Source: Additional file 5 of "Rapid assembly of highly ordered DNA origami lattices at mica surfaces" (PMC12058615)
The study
The authors inject DNA origami triangles (Rothemund design, folded from the M13mp18 scaffold) into a liquid cell over mica and use high-speed atomic force microscopy to follow how the surface changes at different triangle concentrations. The system is cell-free. The buffer is 1 × TAE with 10 mM CaCl2 and 75 mM NaCl.

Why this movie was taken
It is one of a concentration series; this one is labelled 10 nM. It is a single panel, about 1 × 1 µm. There is no fluorescent marker: the false colour shows AFM signal, presumably height, with brighter meaning higher (no colour scale is given). The clock runs from 0 to 1195 s; 0 s is about 10 s after manual injection. Images were recorded at 1 per second for about the first 10 min, then at 0.5 per second with finer pixels; the movie file may repeat or skip images. Scale bar 200 nm.

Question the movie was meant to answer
At this concentration, how do the number and arrangement of triangles on the mica change over time, if at all?

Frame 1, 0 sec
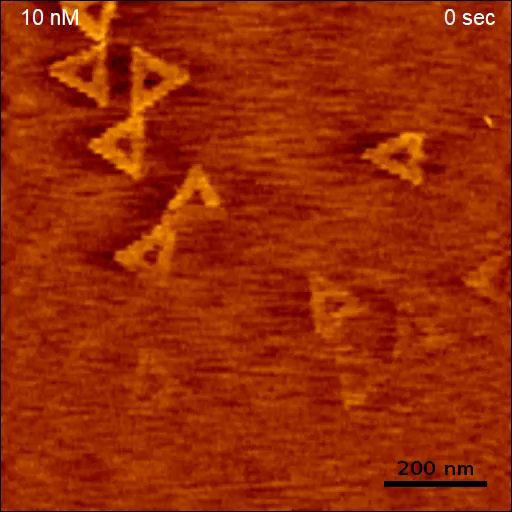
The system is a cell-free sheet-forming one: DNA origami triangles settling from buffer onto mica. In each triangle, short staple strands fold the M13mp18 scaffold into three trapezoidal arms around a central hole, and the sides measured here, about 130 nm, fit that design. DNA and mica are both negatively charged, so Ca2+ is needed to bridge them. Na+ is known to compete for those sites and loosen the bond, so adsorbed triangles can slide, rotate or leave rather than freeze where they land. In related work, this mobility lets crowded triangles rearrange into ordered lattices. The experiment asks whether 10 nM supplies enough of them to do that here.

About 10 s after injection, adsorption has only begun. Fewer than a dozen triangles are discernible and most of the mica is bare. Several already meet at or near their corners in a short chain, while another lies alone. These contacts could reflect blunt-end stacking or chance encounters; one frame cannot tell. One triangle lacks its base, cut off along a scan line, so it probably moved or detached while being imaged, although damage is possible. The fainter triangles lower down may be weakly held and mobile, or poorly tracked by the tip.

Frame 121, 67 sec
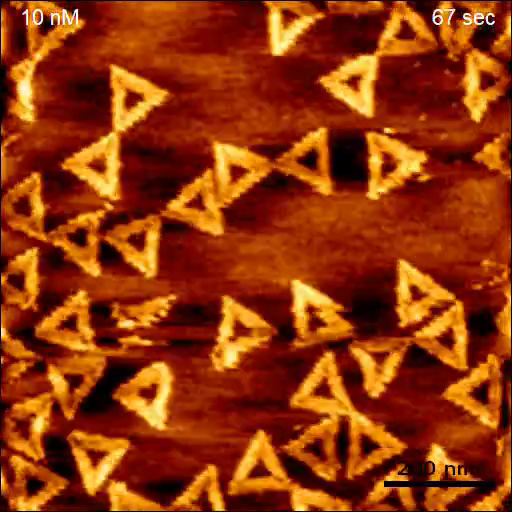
Adsorption now clearly outpaces loss: the population climbs from about twenty triangles, the number present once the tip resolves the lower field at 1 s, to about forty, counting those cut by the frame border. Bare mica still dominates. Each arrival is probably captured by Ca2+ bridges, but whether it landed from solution or slid in from outside cannot be resolved.

The triangles stay mobile. The lone one rotates and moves away, and the lower cluster repeatedly trades partners, ending with three triangles around a shared corner; one streaked triangle was probably moving during its scan. Yet one corner-joined pair appears to persist throughout, arguing that some contacts are more than chance encounters. Blunt-end stacking could hold it, though strong attachment to mica could too. Contacts are still local, with mixed orientations and no lattice.

The truncated and faint triangles noted at 0 s were probably intact but poorly tracked, since whole triangles, and others below them, are resolved there just 1 s later.

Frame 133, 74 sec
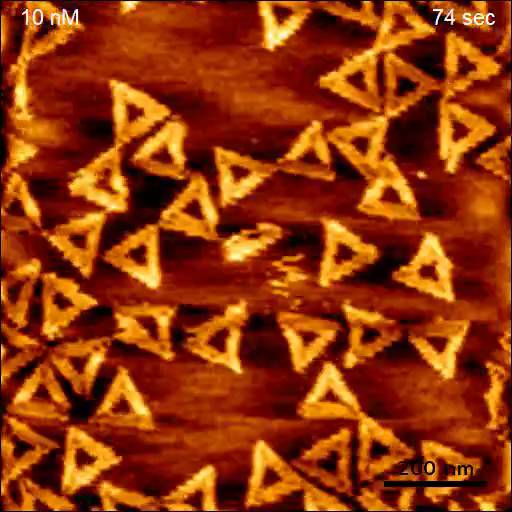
Adsorption still outpaces loss: about half a dozen more triangles are present after 7 s, with several filling bare mica between 72 and 74 s. One appears beside the left corner-joined pair by 69 s, then turns until its edge lies along the pair's upper member. Captured triangles can evidently keep sampling positions next to their neighbours.

The contacts differ in lifetime. Two triangles lying edge to edge at 67 s have separated by 69 s, while new edge-facing pairs form elsewhere. In the central corner-joined pair, one triangle pivots but keeps its corner contact. This favours a flexible corner association, perhaps blunt-end stacking, over firm anchoring of both to mica. The edge-facing pair in the lower cluster persists, so packing is locally stable in places, but orientations remain mixed and no lattice has formed.

A tall, irregular body changes shape and position between frames. It is probably one or more folded, overlapping or poorly attached triangles, though an aggregate or tip disturbance is possible.

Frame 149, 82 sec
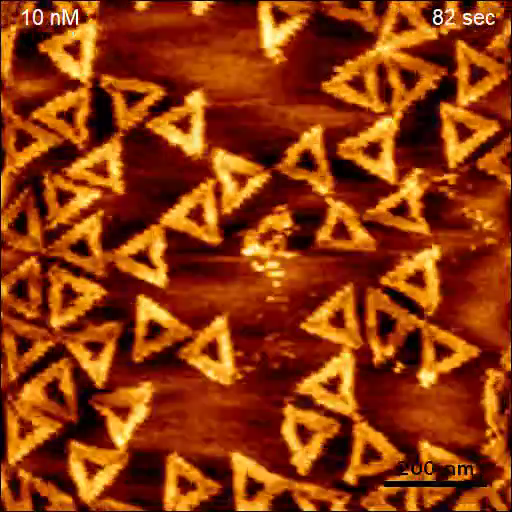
Rearrangement now contributes at least as much as net adsorption: the count rises only slightly, while triangles form a denser group along the left border. There, partly visible triangles slide or turn into view, so some of the gain is lateral entry. One more appears among them within about 2 s, its route unresolved. By 82 s about five triangles converge corner-first near one point with edges facing, the most lattice-like packing so far, though small and imperfect.

Edge-facing contacts still exchange. The lower pair I called locally stable has separated by 77 s, and one member now faces the triangle above. On the right, triangles meet by a corner, then pivot into a compact group with two parallel gaps. Several corner contacts, including the central pair, survive this turning, suggesting they act as hinges while edges find new partners. Ca2+ bridging weakened by Na+ probably permits this search.

The tall body keeps changing shape without resolving into a triangle, so it is probably loosely attached.

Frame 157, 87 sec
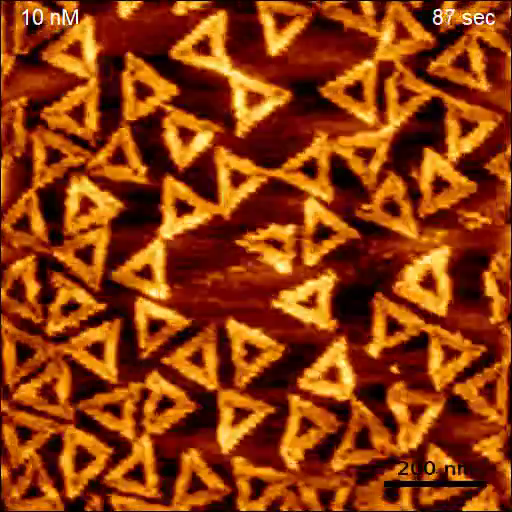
Adsorption has picked up again: roughly ten more triangles are present after 5 s, many of them filling bare mica in the lower half between 85 and 87 s. A corner-joined pair appears on open mica near the top within about 2 s and stays joined as it shifts. It could have landed already linked or joined after landing.

Crowding brings more triangles within reach of a corner contact, and small nodes now form where three or four corners meet. Several corner links persist, including the central pair and the lower trio, which gains a neighbour beside it. Edge-facing arrangements again exchange: one member leaves the compact right-hand group by 84 s, and the five-triangle packing on the left changes geometry rather than growing. Corners therefore probably act as the longer-lived hinges, but these nodes are not yet a continuous lattice.

The tall body now shows a small, ragged triangular outline, favouring a distorted or loosely attached triangle over an aggregate.

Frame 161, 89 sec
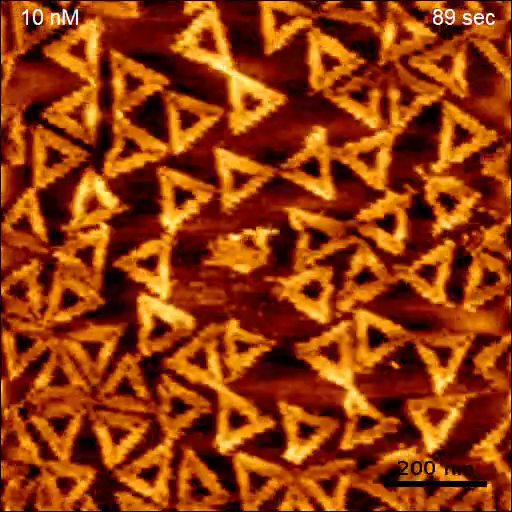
Local ordering now advances more than adsorption. The count changes little, with perhaps two or three triangles added; one fills bare mica right of centre. In the lower left, triangles have turned so that two neighbouring multi-corner nodes form, with edges facing across narrow gaps. The nodes appear to share triangles, so packing has begun to extend beyond a single node, although it is still irregular. A similar fan of about five triangles closes around one point at the upper right, where another triangle has joined. Elsewhere, three triangles on the upper left enclose a triangular gap.

On the right, one triangle rotates by roughly 30° while keeping its corner beside the same partner, and the central and lower corner links persist too. This again supports corners as hinges, probably through weak end stacking, with crowding narrowing the orientations available.

The tall body has lost the triangular outline I used to identify it, so an aggregate remains possible.

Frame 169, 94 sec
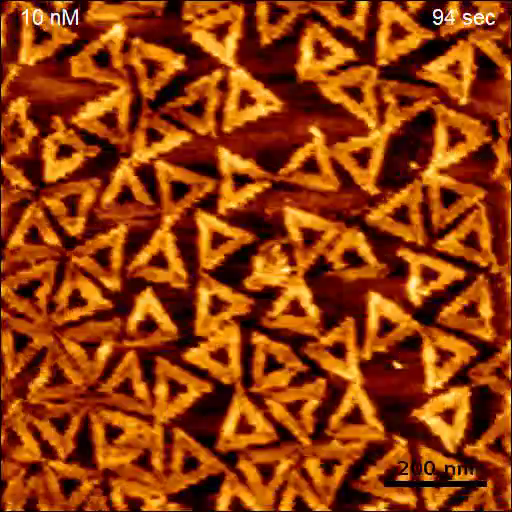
Adsorption and ordering now proceed together. Several triangles are added, most clearly two that appear by 92 s on the bare mica beside the tall body, one above the other and meeting at a corner. Whether they landed linked is unresolved.

In the lower cluster, one triangle turns over about 4 s until its corner points at the node already shared by the lower trio, making four triangles around one point with narrow gaps between edges. Nearby, a triangle swings from pointing sideways to pointing at its partner while their corner contact survives, again fitting a hinge. Along the left border, the two shared nodes persist and others lie above them, so local order is extending. On the right, three triangles now pack edge to edge.

Order remains reversible: the upper-right fan is compact at 92 s but has loosened by 94 s. Weak contacts probably let poor fits be corrected.

The tall body briefly shows a ragged ring at 90 s, again favouring a distorted or partly attached triangle, though not excluding an aggregate.

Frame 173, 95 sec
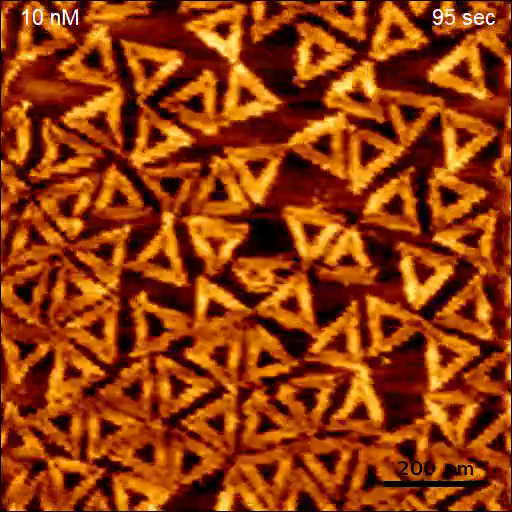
Crowding is now turning corner hinges into multi-triangle nodes, with a small net gain of perhaps three to five triangles in about a second. In the lower cluster, the four-triangle node gains a member: where one triangle pointed up into it, two now flank a narrow vertical gap, so about five corners converge. The node is still incomplete. In other work, mobile triangles without blunt ends also anneal into hexagonal order on mica (PMC9853508), so crowding on a loosening surface could be enough to drive this without end stacking.

Above the central bare mica, two neighbours turn to bring their edges parallel. To their left, four triangles occupy space that held three, one probably newly adsorbed. The upper-right fan that loosened at 94 s is regathering around a corner point, with one member reoriented. The central edge-facing pair and the upper corner-joined pair persist, so both contact types can survive neighbouring rearrangements.

The tall body is now lower and flatter, with one side near 130 nm. This favours a distorted triangle spreading onto mica, although its interior remains irregular.

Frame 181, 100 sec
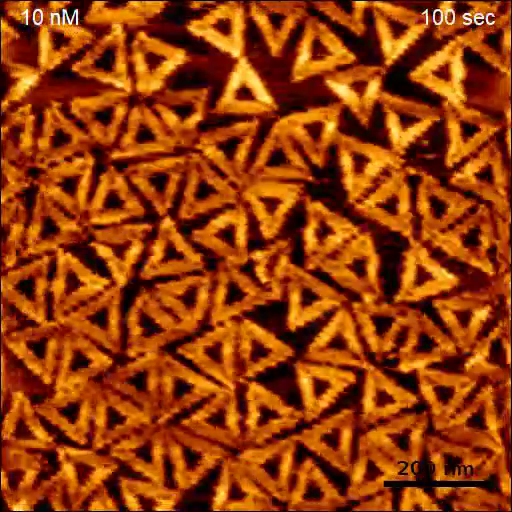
Crowding now limits where triangles can turn, and packing extends across most of the field. The count rises modestly, perhaps by five to ten, yet bare mica shrinks to scattered pockets.

Mostly resident triangles build the new nodes. In the upper left, neighbours turn between 97 and 99 s until about five corners converge; another multi-corner node, left of centre, is already assembled by 97 s. Right of centre, a triangle facing an inverted neighbour across an open wedge closes to edge-parallel within about a second. The upper corner-joined pair again acts as a hinge: its lower member pivots without losing contact.

Bonds remain reversible. In the lower cluster, an edge-facing pair opens at 97 s and closes by 99 s, so crowding probably makes regained contacts likelier, whatever their strength. Nodes remain irregular, often missing members.

The tall body shrinks to a small ragged remnant, weakening my reading of a triangle spreading flat; a damaged origami or aggregate now seems likelier.

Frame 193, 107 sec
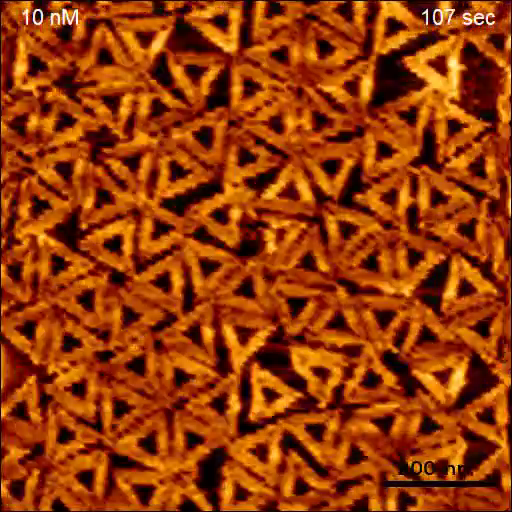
Adsorption is now closing the layer. Roughly ten or more triangles are added in 7 s, mostly in the upper part of the field, where a wide band of bare mica at 100 s is largely filled by 104 s. Whether each landed from solution or slid in remains unresolved, but only pockets of mica are left, many about a triangle wide or smaller.

New arrivals also force residents to rearrange. The five-corner node left of centre opens by 102 s, and the central edge-facing pair breaks up. The upper corner-joined pair persists at 102 s but cannot be traced after that. In its place, between 105 and 107 s, triangles turn edge to edge and join two neighbouring nodes. The lower-cluster node survives, with about six triangles around it, close to six-fold packing. Well-filled nodes may last because several neighbours restrain each member.

Some bars lack resolved holes, probably because triangles overlap or move during scanning. The tall remnant stays ragged.

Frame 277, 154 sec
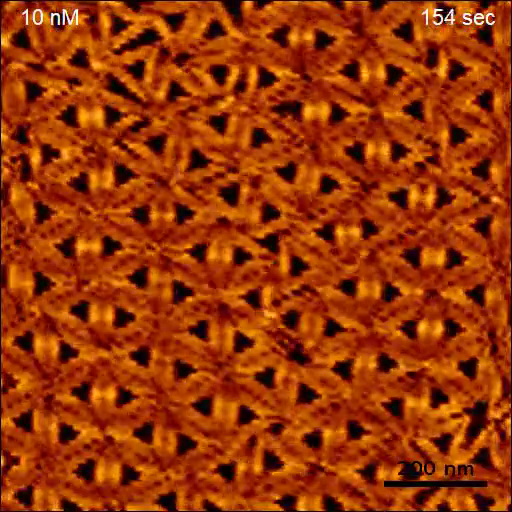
The surface now passes from a crowded layer to a nearly closed, ordered one. Adsorption fills most large mica gaps by 116 s, and resident triangles then anneal over the next 40 s. By 154 s the field shows about 110 resolved triangle holes; most triangles point alternately left and right, share narrow edge gaps and meet about six to a node, so the separate nodes have merged into a lattice spanning most of the field.

Annealing is not steady. A pocket big enough for a triangle opens in the lower centre by 119 s and is still open at 124 s, and a narrower gap is there again at 131 s. A central node splays into a star-shaped gap and upper-central triangles fall back into open wedges at about 121–131 s. Most of this is repaired by 154 s. Probably Na+-weakened bridges let misfits turn, exchange or leave, while crowding favours the alternating arrangement that packs most triangles.

Facing neighbours are typically offset along their shared edge by 15–20 nm, arguing against a rigid edge bond. Disorder persists in the upper left and lower right, perhaps because extra or poorly fitted triangles are jammed there. The tall remnant is no longer clearly identifiable.

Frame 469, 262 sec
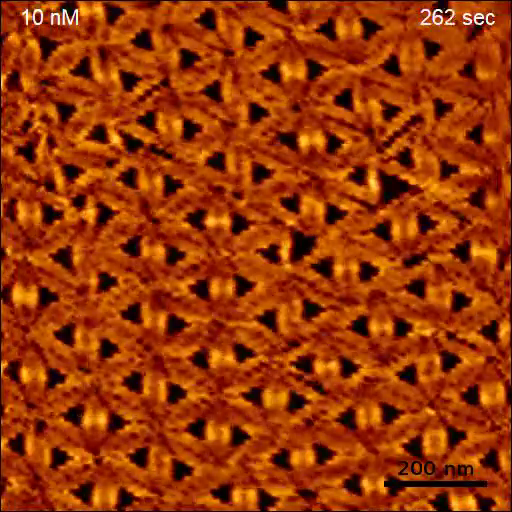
The layer has shifted from filling to maintenance: about 112 triangle holes are resolved throughout, while single triangles leave and are replaced. In one opening, at the upper right from about 155 to 164 s, the space runs to within one arm's width of the neighbours' holes on all three sides, whereas ordinary neighbours' holes lie two arms apart. All three arms are therefore gone: this is a vacancy left by a whole triangle, made smaller than a triangle by neighbours leaning in. Other openings come and go at 175–182, 214–223 and 246–250 s.

The upper-left disorder first worsens, with irregular gaps and streaked, probably mobile triangles at 161–173 s, then largely reorganises into the alternating lattice by 189 s. Losing or loosening a triangle probably let the others turn into register. The lower right is slower, with gaps there until about 223 s and closure by 235 s.

One misfit endures: an extra triangle hole remains wedged between paired neighbours in the upper left from 189 s onward, suggesting a locally trapped arrangement or two overlapping triangles.

By 260–262 s, two more enlarged openings and narrow slits have appeared right of centre and above it, probably also narrowed vacancies. The lattice's common shift could simply be instrument drift.

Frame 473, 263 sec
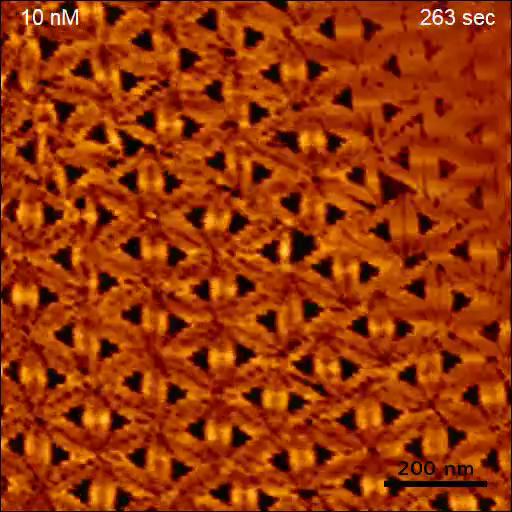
The layer did not visibly rearrange over this second. Triangles keep their places and their alternating left-right orientations across the field, and the wedged misfit in the upper left persists. The two enlarged openings right of centre also remain at nearly the same size and position, so they are unlikely to be single-scan glitches. Neighbouring triangles have neither closed them nor opened them further, which fits single-triangle vacancies that wait longer than a second for a replacement.

Toward the upper right, triangles lose their sharp edges and their central holes look shallower, yet those holes stay in register with the lattice. Desorption would instead have exposed low, bare mica, so this is probably a lapse in tip tracking or image rendering. The slit above the larger opening looks partly interrupted within that blurred patch, so it cannot be counted as closing.

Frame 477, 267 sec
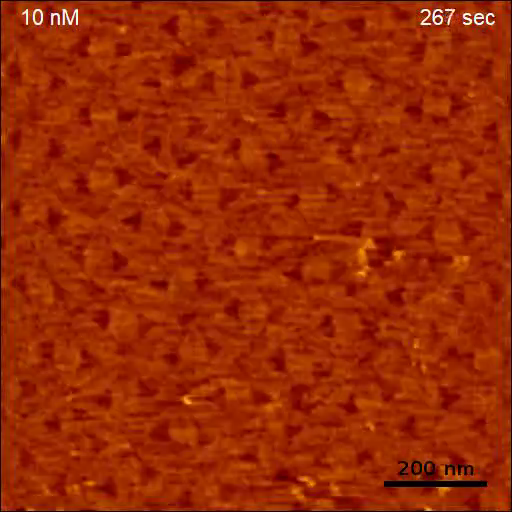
The triangle layer probably stayed in place over these 4 s, while the tip's hold on the surface lapsed. At 265 s nearly all hole contrast vanishes across the whole field at once, yet by 267 s triangular holes return faintly, often in facing pairs spaced much as before. A lattice that desorbed would have exposed broad, low mica and could hardly have reassembled within 2 s. This supports reading the blurred upper-right patch at 263 s as the start of a tracking lapse.

A few raised, irregular bodies now stand on the layer, right of centre and near the bottom. They hold nearly the same positions from 265 to 267 s, so they are probably real material rather than random noise: perhaps loosely bound DNA or lifted triangle arms, possibly deposited or disturbed by the tip. None was evident at 263 s, although a firmer tip might have flattened or swept them aside.

Contrast is too weak to tell whether the enlarged openings or the wedged misfit survive.

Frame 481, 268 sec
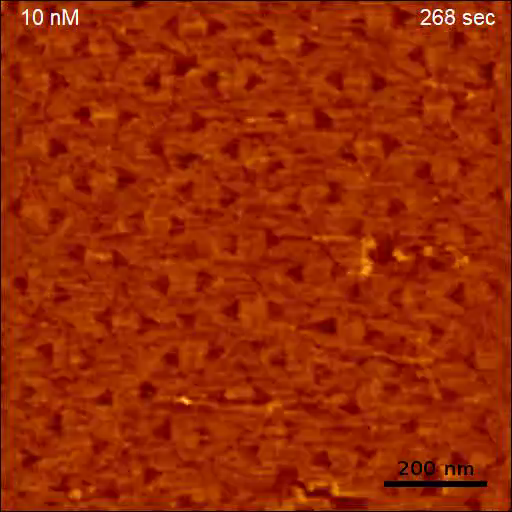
The layer held its arrangement over this second, with no convincing adsorption, loss or rotation. Triangular holes are a little clearer than at 267 s, many still in facing pairs, which further supports a lapse in tip tracking rather than desorption and reassembly.

The raised bodies right of centre and near the bottom reappear in nearly the same arrangement and in the same place, with holes and bodies shifting by no more than about 2 nm. Material floating past would not stay put like this, so the bodies are held on the layer or the mica. The right-hand group changes in detail, covering slightly more area, with an extra small lump between two earlier ones, so some material is probably loose. Its tallest, elongated body borders a low, irregular gap. That would fit a displaced or damaged triangle beside its vacated site, but adsorbed debris with poor tip tracking beside it would look similar. Whether this gap is one of the earlier enlarged openings remains unclear.

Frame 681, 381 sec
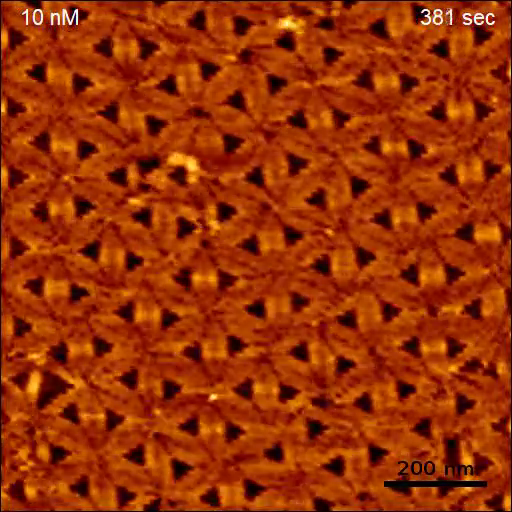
The triangles now hold a nearly closed, dynamically maintained lattice. As tip tracking recovers, clearly so from 287 s, sharp holes return in alternating left-right pairs at near-constant density, about 106–110 resolved per field, confirming that the layer survived the lapse. Pairs are still commonly offset along their shared edge, again fitting loose edge contact.

The right-of-centre raised bodies thin by 287 s and are gone by 295 s, so loosely held material is likelier than a fixed damaged triangle. The enlarged openings there are gone too; triangles have refilled them, though the lapse hides when.

New defects also form. A ragged raised ring, about a triangle across, appears in the upper left by 292 s, condenses by 324 s and persists beside closely spaced extra holes, probably a jammed or overlapping triangle; whether it is the earlier wedged misfit is uncertain. At the lower left, one lattice site empties by about 378 s. The opening reaches to one arm's width of its neighbours on all sides, so a whole triangle has left, and the raised bar beside it is probably the facing neighbour's arm, now without a partner. A narrow lower-right slot persists from about 304 s, perhaps because it is too narrow to admit another triangle.

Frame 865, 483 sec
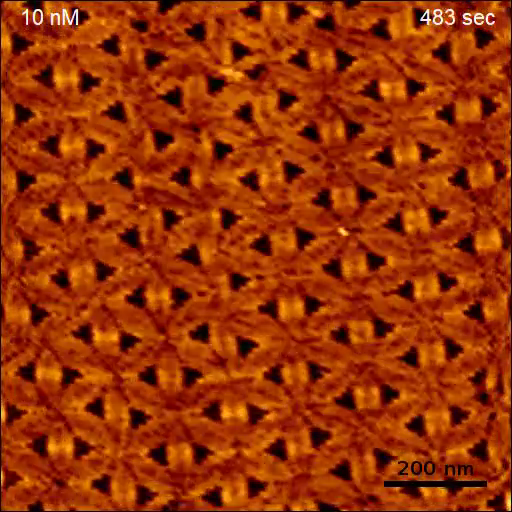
The lattice keeps repairing itself and ends this interval more orderly, with near-constant triangle density and no broad mica exposed. Vacancies the size of one triangle come and go: the lower-left one closes by 391 s, just as another opens about 250 nm away and lasts until about 403 s. A third opens right of centre at about 404 s. At 411–413 s it closes while the adjoining site, about 100 nm away, empties; a neighbour probably moved into the gap and left its own place vacant. That site is refilled by 425 s. Two more vacancies appear at the left at about 415–426 s and another at the lower left at 456–463 s. Each lasts seconds, and its replacement fits the site. Whether replacements come from solution is unseen, and the tip may dislodge some triangles.

The upper-left jam loosens more slowly: its raised patch persists to 415 s, thins by 431 s and is gone by 450 s, with its closely spaced extra holes resolved. A surplus triangle may have left or been absorbed into the layer. One left-hand vacancy passes into a ragged raised patch by 426 s, which clears by 450 s, probably a triangle landing badly before settling or leaving. Neighbours in the upper left still sit unusually offset, so annealing there remains incomplete. The lower-right slot is no longer evident.

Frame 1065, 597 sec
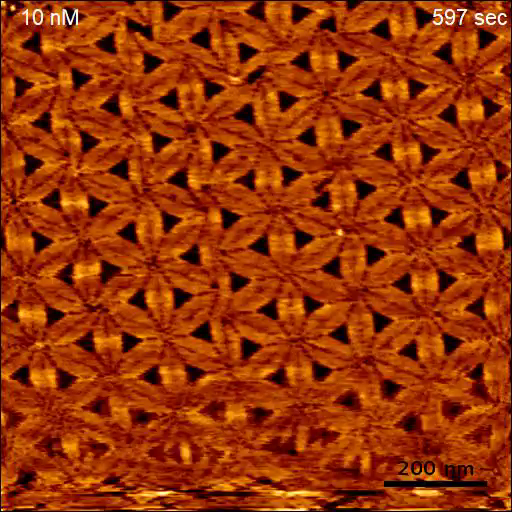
The lattice maintains itself by losing and replacing single triangles, with near-constant density and no lasting loss. Right of centre, one site empties at 510–512 s and refills, then another about 240 nm away empties at 517–520 s and is filled within the next two seconds. A ragged gap with slits at the upper left, at about 539–542 s, heals by 544 s, and a vacancy left of centre lasts from about 556 to 565 s. In each clear case one arm's width, not two, separates the opening from its neighbours' holes on every side, so a whole triangle is missing. The bar beside it is probably the facing neighbour's own arm. Replacement from solution is likely but unseen, and the tip may help eject triangles.

Triangles also slide along shared edges. In the upper left, facing pairs that sat about 15 nm out of register at 502 s are 30 nm out by 520 s and over 40 nm by 560 s, while pairs on the right stay within about 10 nm, so drift cannot explain it. Upper-left order therefore shifts rather than steadily improves. A distorted hole near the top probably marks a damaged or overlapped triangle, and a new irregular one appears right of centre.

By 597 s, finer imaging resolves arms radiating from nearly six-fold nodes; this sharpness is not new ordering, nor are the smeared bottom rows desorption.

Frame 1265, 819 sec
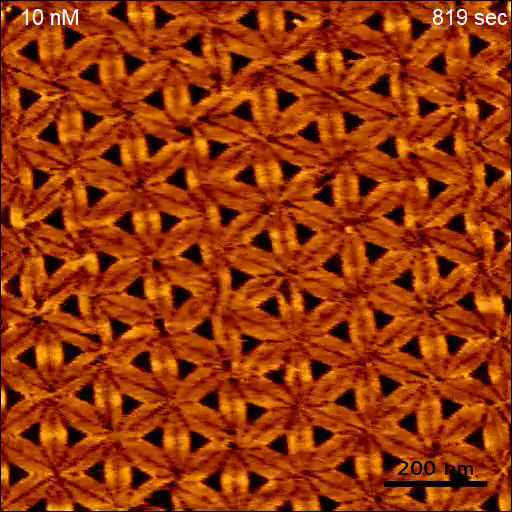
The lattice keeps exchanging single triangles at near-constant density, but it also shifts in larger blocks. In the upper left, where pairs had sat over 40 nm out of register, triangles are still misaligned at 671 s. At 701 s a row there is briefly disrupted, with raised streaks and open gaps, and within 3–6 s its pairs sit squarely, about 10 nm out. Loosening or losing a triangle probably freed the row to slide. The left stays aligned until about 800 s. It then changes abruptly: by 819 s nearly a third of pairs near the left border, and about as many near the right, where none had been offset, exceed 30 nm, while most central pairs stay matched, so uniform drift cannot explain it. Raised bars and vacancies appear at both sides at about 805–813 s, just as this happens. Neighbouring offsets suggest coordinated sliding of rows, because tight packing makes one triangle's movement displace others.

Whole-triangle vacancies, for example at the lower right around 644–654 s, the left at 744–751 s and the lower left at 797–804 s, each close within seconds, so replacement is rapid; the tip may contribute to the losses. The small irregular hole right of centre, by contrast, appears to persist, favouring a damaged triangle.

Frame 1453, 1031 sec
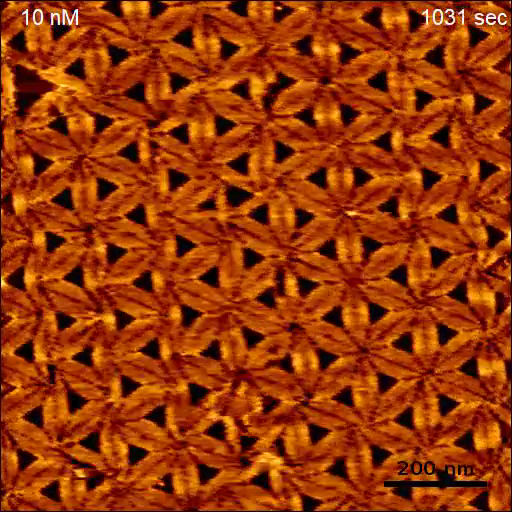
The lattice keeps its triangle density while whole strips slip, and the staggered arrangement near the left border spreads. About 30% of left-hand pairs are more than 30 nm out of register at 819 s, over half by 855 s and about 60% from 889 to 991 s, several by about half a side; stagger also persists near the right border, while most central pairs stay matched. Columns bounded by straight edges can slide past one another without needing more mica, so loose edge contacts probably let six-fold nodes split into half-nodes at little packing cost.

Triangle turnover is faster here, roughly nine vacancies per 100 s against about four in the previous interval. At about 838–844 s two vacancies are open at once on the left and in the centre. As the left one fills, the adjoining site empties, so a neighbour probably moved across; that vacancy then lasts to about 868 s. Others at the right (885–902 s) and lower centre (905–909 s) also refill. At 993 s a left-of-centre site is vacant; by 1000 s it is only partly closed, and its hole is still enlarged at 1031 s, suggesting that an incomplete or poorly seated triangle has landed. A new upper-left vacancy and a ragged lower-centre patch with partly obscured holes are unresolved; overlap, damage or tip disturbance could explain the patch.

